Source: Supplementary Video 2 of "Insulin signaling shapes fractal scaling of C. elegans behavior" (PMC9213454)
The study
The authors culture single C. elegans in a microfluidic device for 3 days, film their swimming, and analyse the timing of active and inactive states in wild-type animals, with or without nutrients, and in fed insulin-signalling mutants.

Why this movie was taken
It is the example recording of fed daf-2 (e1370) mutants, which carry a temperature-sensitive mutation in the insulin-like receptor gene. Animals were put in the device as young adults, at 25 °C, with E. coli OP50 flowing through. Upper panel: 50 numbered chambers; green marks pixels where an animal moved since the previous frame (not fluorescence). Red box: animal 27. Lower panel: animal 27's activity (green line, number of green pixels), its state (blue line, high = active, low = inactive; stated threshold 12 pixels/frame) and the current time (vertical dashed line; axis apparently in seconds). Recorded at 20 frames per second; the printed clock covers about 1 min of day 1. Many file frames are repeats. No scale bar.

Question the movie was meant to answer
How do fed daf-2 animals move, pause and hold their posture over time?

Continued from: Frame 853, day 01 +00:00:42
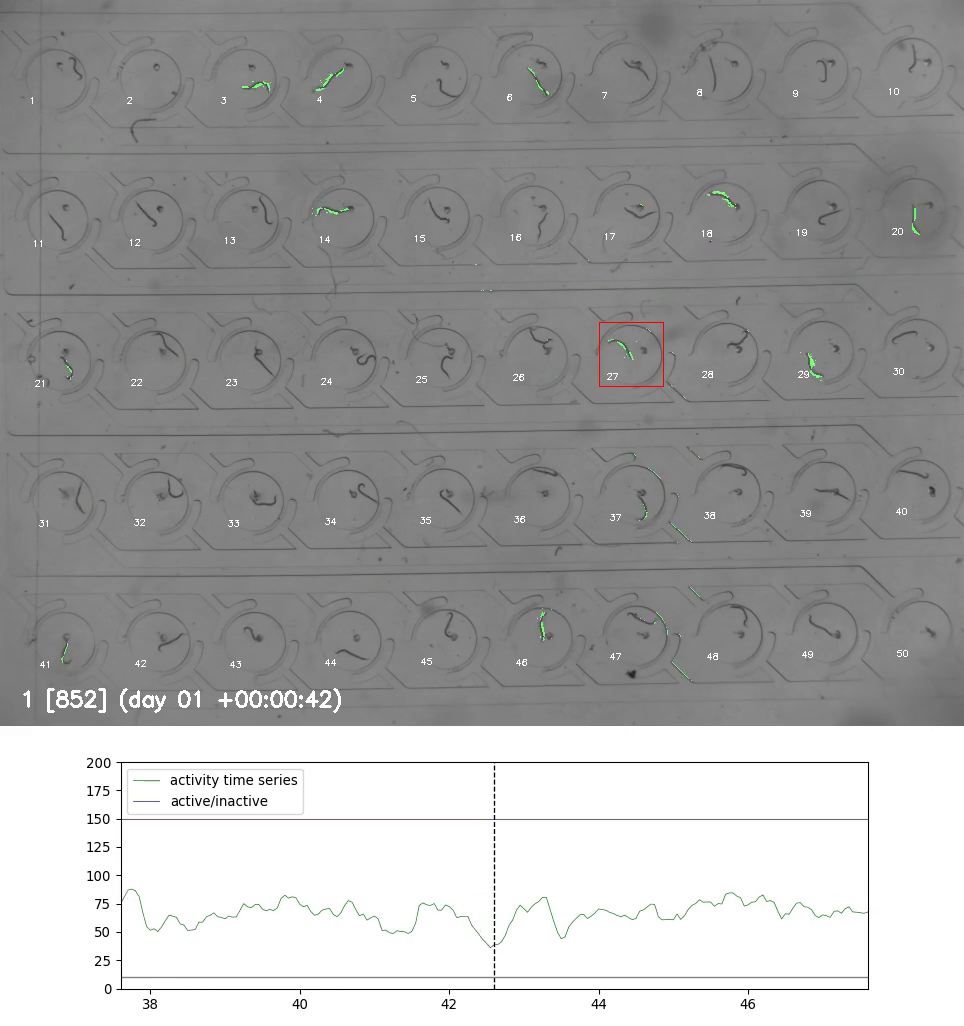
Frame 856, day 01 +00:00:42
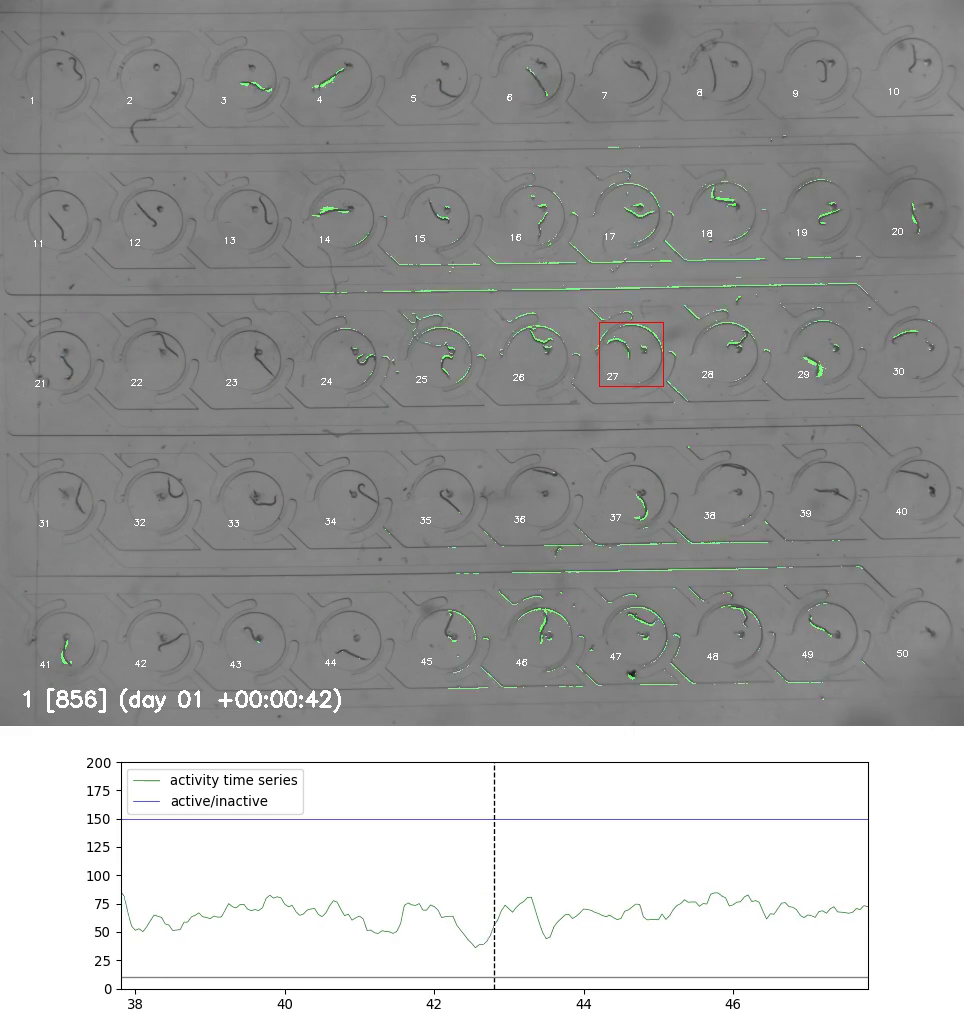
Animal 27 is deepening its bend rather than pausing. Its slanted arch curls into a tighter downward-opening arch within 0.2 s, first with marks strongest toward the two ends, as expected if muscle on the inner side is still shortening and drawing them together. This supports the view that the trough near 42.6 s was a slow part of a bend. Its activity rises from about 37 to 57 as movement spreads along its body, and the strong marks on its chamber wall at this moment add nothing visible to that rise.

Worm 18 turns a downward-opening arch into an upward-opening bend, so contraction has probably passed to the opposite muscle side, while worm 37 deepens into a C. Worm 21 loses its marks, either at a bend reversal or as drive lapses.

Resting worms such as 16, 17, 25, 26 and 28 light up along with the walls but keep their curves, so they have not clearly woken.

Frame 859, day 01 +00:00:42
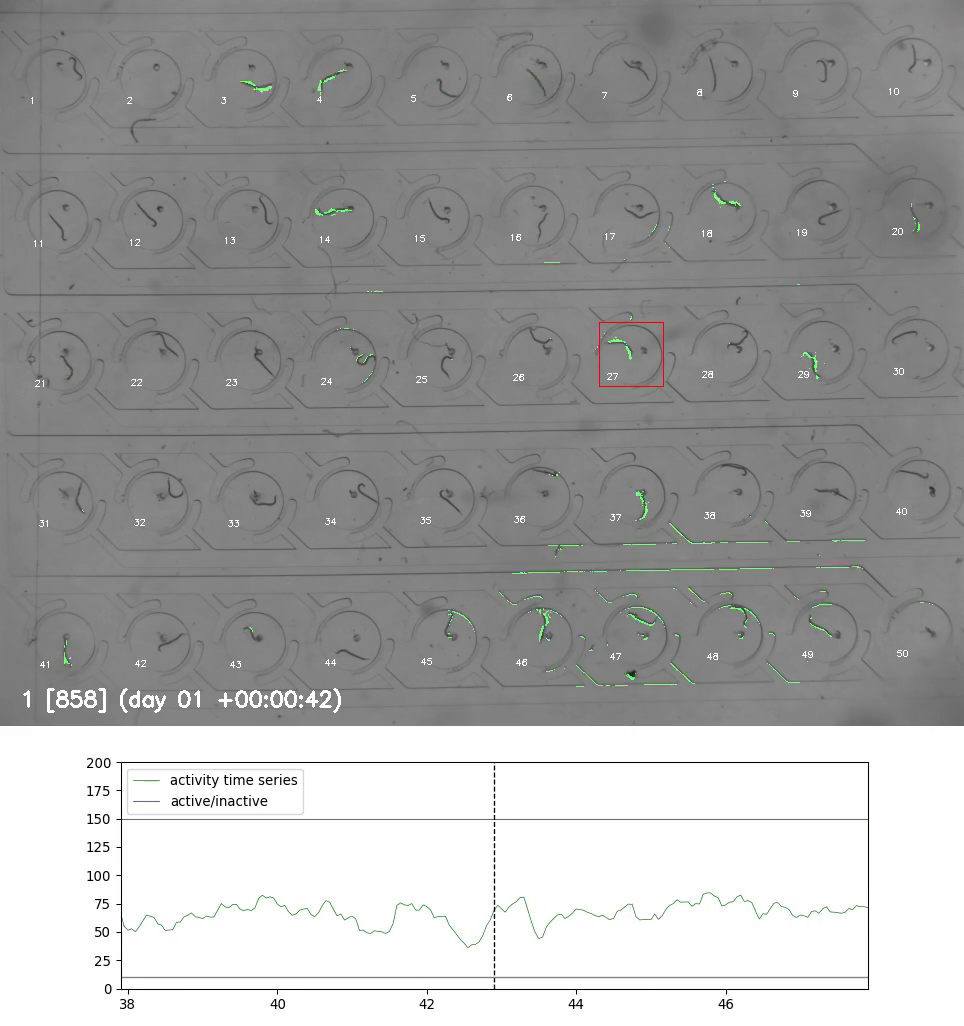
Animal 27 has stopped tightening its arch and is beginning to open it: over about 0.1 s one limb of the arch lifts toward level while the other still hangs down. The shortened muscle is probably relaxing along part of the body as the opposite side takes over. Its activity climbs from about 57 to 72 while broad marks cover its body and its wall marks vanish, so this recovery is real swimming.

Worm 18 opens a sharp bend into a shallower upward-opening curve, worm 29 unfolds into a longer, steeper shape, and worm 4 bends from a nearly straight slant. Worm 6 loses its marks, which could be a bend reversal or a brief lapse.

Worms 16, 17, 25, 26 and 28 lose their marks with the walls but keep their curves, confirming they never woke. Worm 43 is marked at one end while its walls are not, perhaps another local twitch during rest.

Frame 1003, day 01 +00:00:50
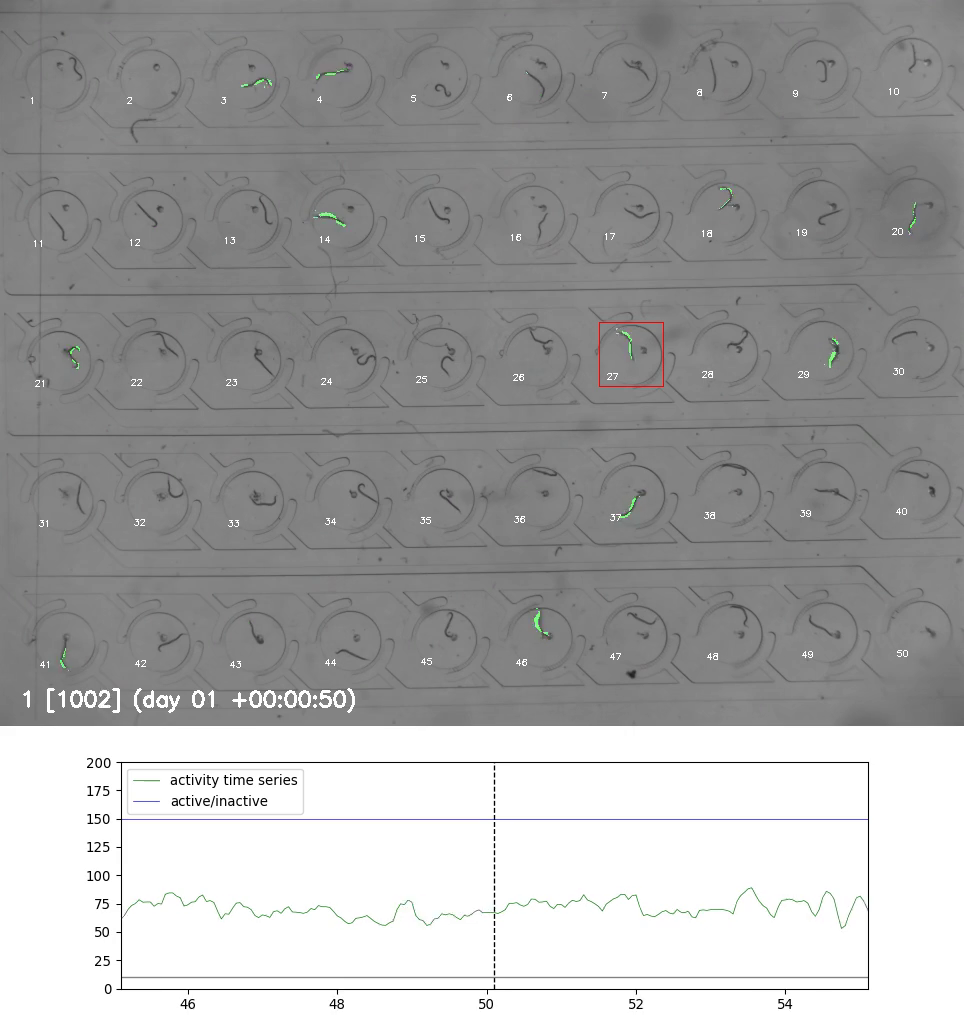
Worm 43 repeatedly bends one end while the rest of its body stays nearly in place. That end tightens into a curl by about 45 s, reopens to a hook, and lies almost straight by 50 s. Local muscle is probably contracting and relaxing without whole-body swimming drive. Worm 5 also ends its run of unchanged posture: from about 44 s it winds its hook into a tighter double bend so slowly that only faint, short movements register, so a quiet worm can reshape itself without swimming.

Several swimmers pause. Worm 6 moves only in brief spells after 43.3 s and is almost motionless from about 47.9 s, with a trace of tip movement at 50 s, so its lapse was a real pause. Worm 21 rests from about 44.3 to 47.1 s and then swims again in broad bends. Worm 41 hesitates in hooks between about 43.5 and 46 s, worm 3 holds a hook near 46 s and worm 18 a curve near 49 s, each resuming within about a second. The shared feature is a bent posture held while drive is withheld, at times that differ between animals. Worm 44's rest reaches about 25 s.

Animal 27 dips to about 45 pixels near 43.5 s, then swims at roughly 55–85 as it turns from a slant to level to steep. Its longer drive remains uninterrupted, with the plot showing activity to 55 s.

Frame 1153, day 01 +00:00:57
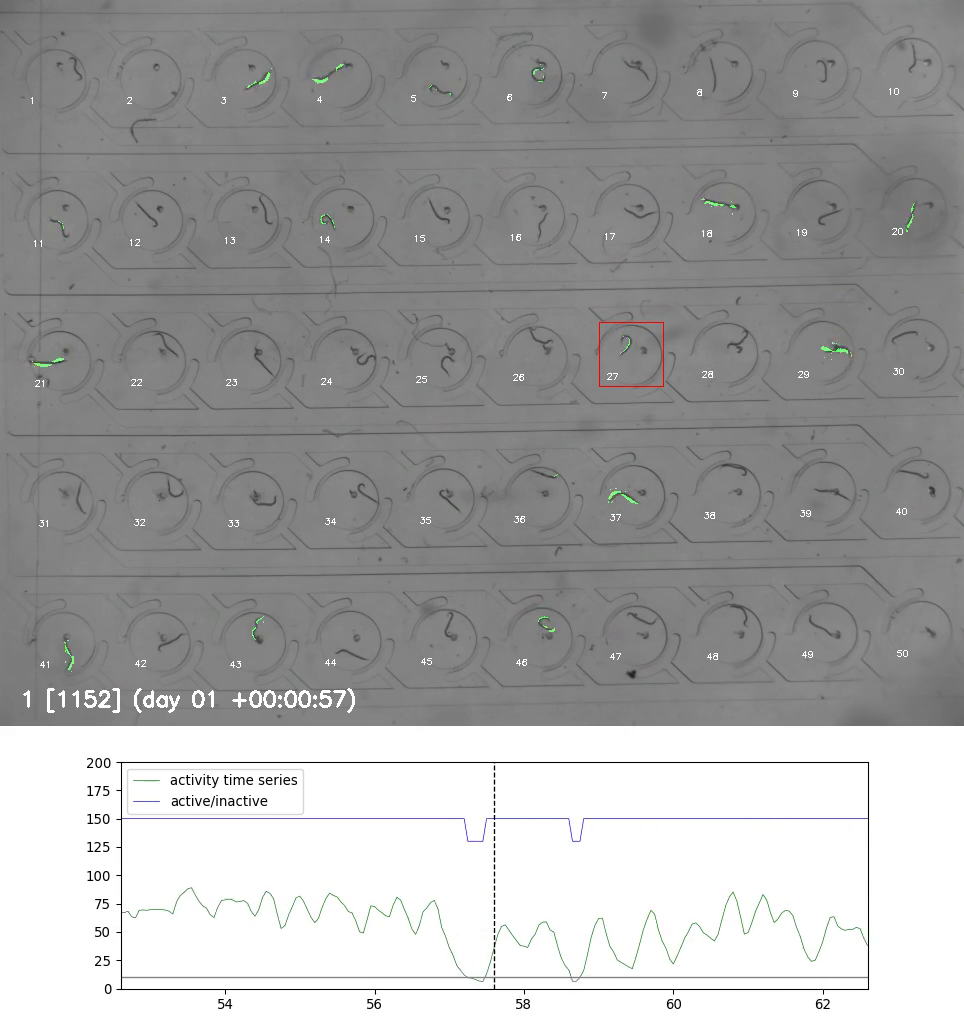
Animal 27's 57-second active bout breaks for the first time. From about 53 s its activity separates into surges roughly 0.4–0.5 s apart, close to the half second it takes for a full bend cycle, so each surge is probably one cycle. It then falls from about 78 pixels at 56.8 s to below 10 by 57.4 s, and the state trace reads inactive for about 0.3 s. The worm goes from an extended, steep posture to a compact hook, holds that hook almost motionless, and starts to move again. A short hold of a deep bend within swimming is what earlier work on wild-type worms calls posing (PMC7478975), and 0.3 s is too short to call sleep. Command drive may have lapsed, or contraction on one side may have been sustained; the recording cannot tell which. The plot shows another lapse near 58.7 s, then larger swings, so its swimming becomes less even.

Worm 46 makes a longer hold: it coils tightly and stays nearly motionless from about 54.7 to 56.4 s before moving again within its curl. Worm 14 also folds into a hook near 57 s. Worm 6 ends its pause near 53 s and coils into a ring. Worm 5 uncurls, worm 43 moves along most of its body, and 11 bends at one end; their walls are unmarked, so resting worms can rouse individually. Worms 9, 16, 34 and 44 stay still, 44 for about 33 s.

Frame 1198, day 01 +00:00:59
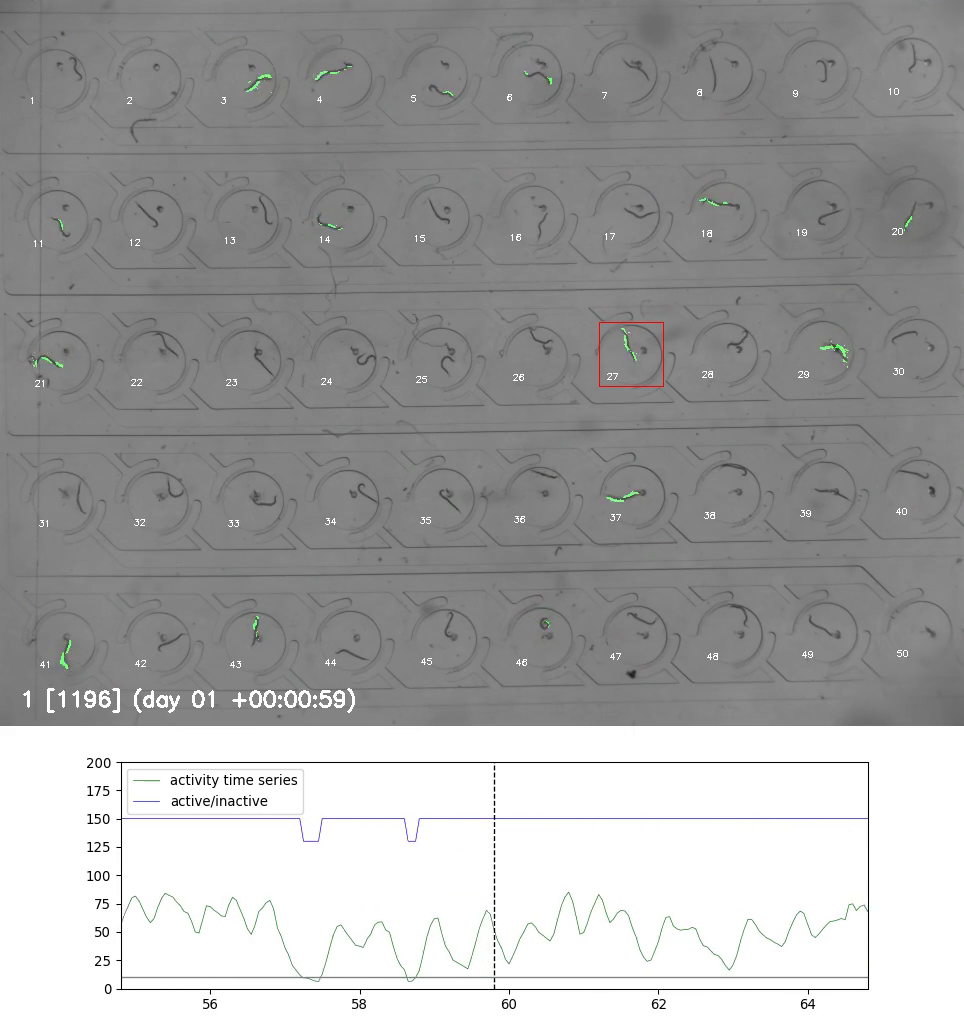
Animal 27 stays bent toward one side for more than two seconds instead of alternating. After its hook it opens partway and sweeps its ends, but its body keeps the same curvature, closes again into a C that is nearly motionless near 58.7 s, and only near 59.3 s bends the other way. Its usual half-cycle lasts 0.25–0.3 s, so the alternation between dorsal and ventral muscle appears to have been suspended while local movements continued. Sustained contraction of one side, or failure to activate the other, would both do this. Activity falls to about 6 pixels during the second hold, with an inactive call of only about 0.2 s, and surges are about 0.55–0.8 s apart around it. By 59.8 s the worm is extended and moving along its body, and the plot ahead shows activity reaching about 85 by 61 s, so this was an interruption of swimming rather than sustained rest.

Coiling and uncoiling appear elsewhere. Worm 46 coils into a ring, opens to a slant near 58.7 s and coils again, ending tightly curled with little motion; worm 14 winds into a tight hook near 58.2 s and reopens; worm 6 uncoils. Worm 43 now bends along most of its body, so its earlier local movements have grown into fuller activity, whereas worms 5 and 11 move mainly at one end, a partial arousal. Worms 9, 16, 34 and 44 stay still, 44 for about 35 s.

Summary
Each daf-2 worm swims by alternating dorsal and ventral muscle contraction, while higher neurons decide whether that rhythm runs. Weak insulin-like signalling at 25 °C probably biases this decision without disabling the motor circuit. About 15 of 48 worms moved at 0 s, and twelve spent most of the minute swimming. Animal 27 bent at about 1.9 cycles per second, no slower than the 1.5 reported for wild-type worms in bulk fluid (PMC2430527). Many swimmers paused and restarted: worm 3 near 7 s, 46 near 15 s, 4 near 28.7 and 35 s, 21 for about 3 s from 44 s, 6 for about 5 s from 48 s. They often held a hook, curve or coil. Worm 44 stopped swimming near 9 s and then rested apart from brief twitches. Worms 9, 16 and 34 never visibly changed. Many marks at 12 s came from image shift, not waking. Animal 27 swam for 57 s, mostly at 50–90 pixels; deep, slow bends gave dips to about 37 at 33.8 and 42.6 s. It then stayed bent to one side for about two seconds, with inactive calls of about 0.3 s at 57.3 s and 0.2 s at 58.7 s.

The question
Mostly answered for this minute. Fed daf-2 worms either swim vigorously with pauses of about 0.3 s to several seconds, or stay quiet for most of the minute, usually in curves or hooks. Brief holds of a bent posture match the 'posing' described in wild-type worms (PMC7478975). The study's companion recordings give a comparison: 46 of 50 chambers of fed wild-type worms showed movement more than half of the time, against 12 here and 26 for fed daf-16. Yet the highlighted wild-type animal had 17 inactive calls in about 65 s, each 0.25 s or shorter, against two for animal 27. So this daf-2 example combines fewer swimmers with fewer brief pauses in its highlighted swimmer. One recording per genotype cannot give bout statistics, separate sleep from paralysis, or exclude differences between devices.

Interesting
1. Quiet worms reshape themselves without swimming: 24 (6–11 s), 33 (9–21 s), 25 (20–38 s), 5 (44–50 s) and one end of 43 from 37 s, some with almost no frame-to-frame change. A pixel-change threshold would call this inactive. Local motor circuits or slow muscle tone may act while whole-body drive is withheld. Confident of the shape changes, unsure of the cause; calcium imaging of muscle and motor neurons during rest would test it.

2. Animal 27's lapses are not simply weaker swimming. Its activity surges before the lapse match whole bend cycles of about 0.5 s, but from 57.0 to 59.3 s its body stays curved to one side. Side-to-side alternation seems to stop first, with contraction held on one side. Moderately sure from one animal; tracking signed body curvature across many lapses, with calcium imaging of both muscle sides, would test it.

3. Worms sharing genotype, food and temperature differ strongly and do not switch together. Fewer swimmers appear in the daf-16 recording too, so raised DAF-16 activity alone need not explain quiet worms. Other work finds daf-2(e1370) worms prefer food over exploration (PMC4656132); sleep drive, injury or paralysis are also possible. Confident of the split, not its cause; test with a touch or light stimulus, DAF-16::GFP imaging, and daf-16; daf-2 double mutants.

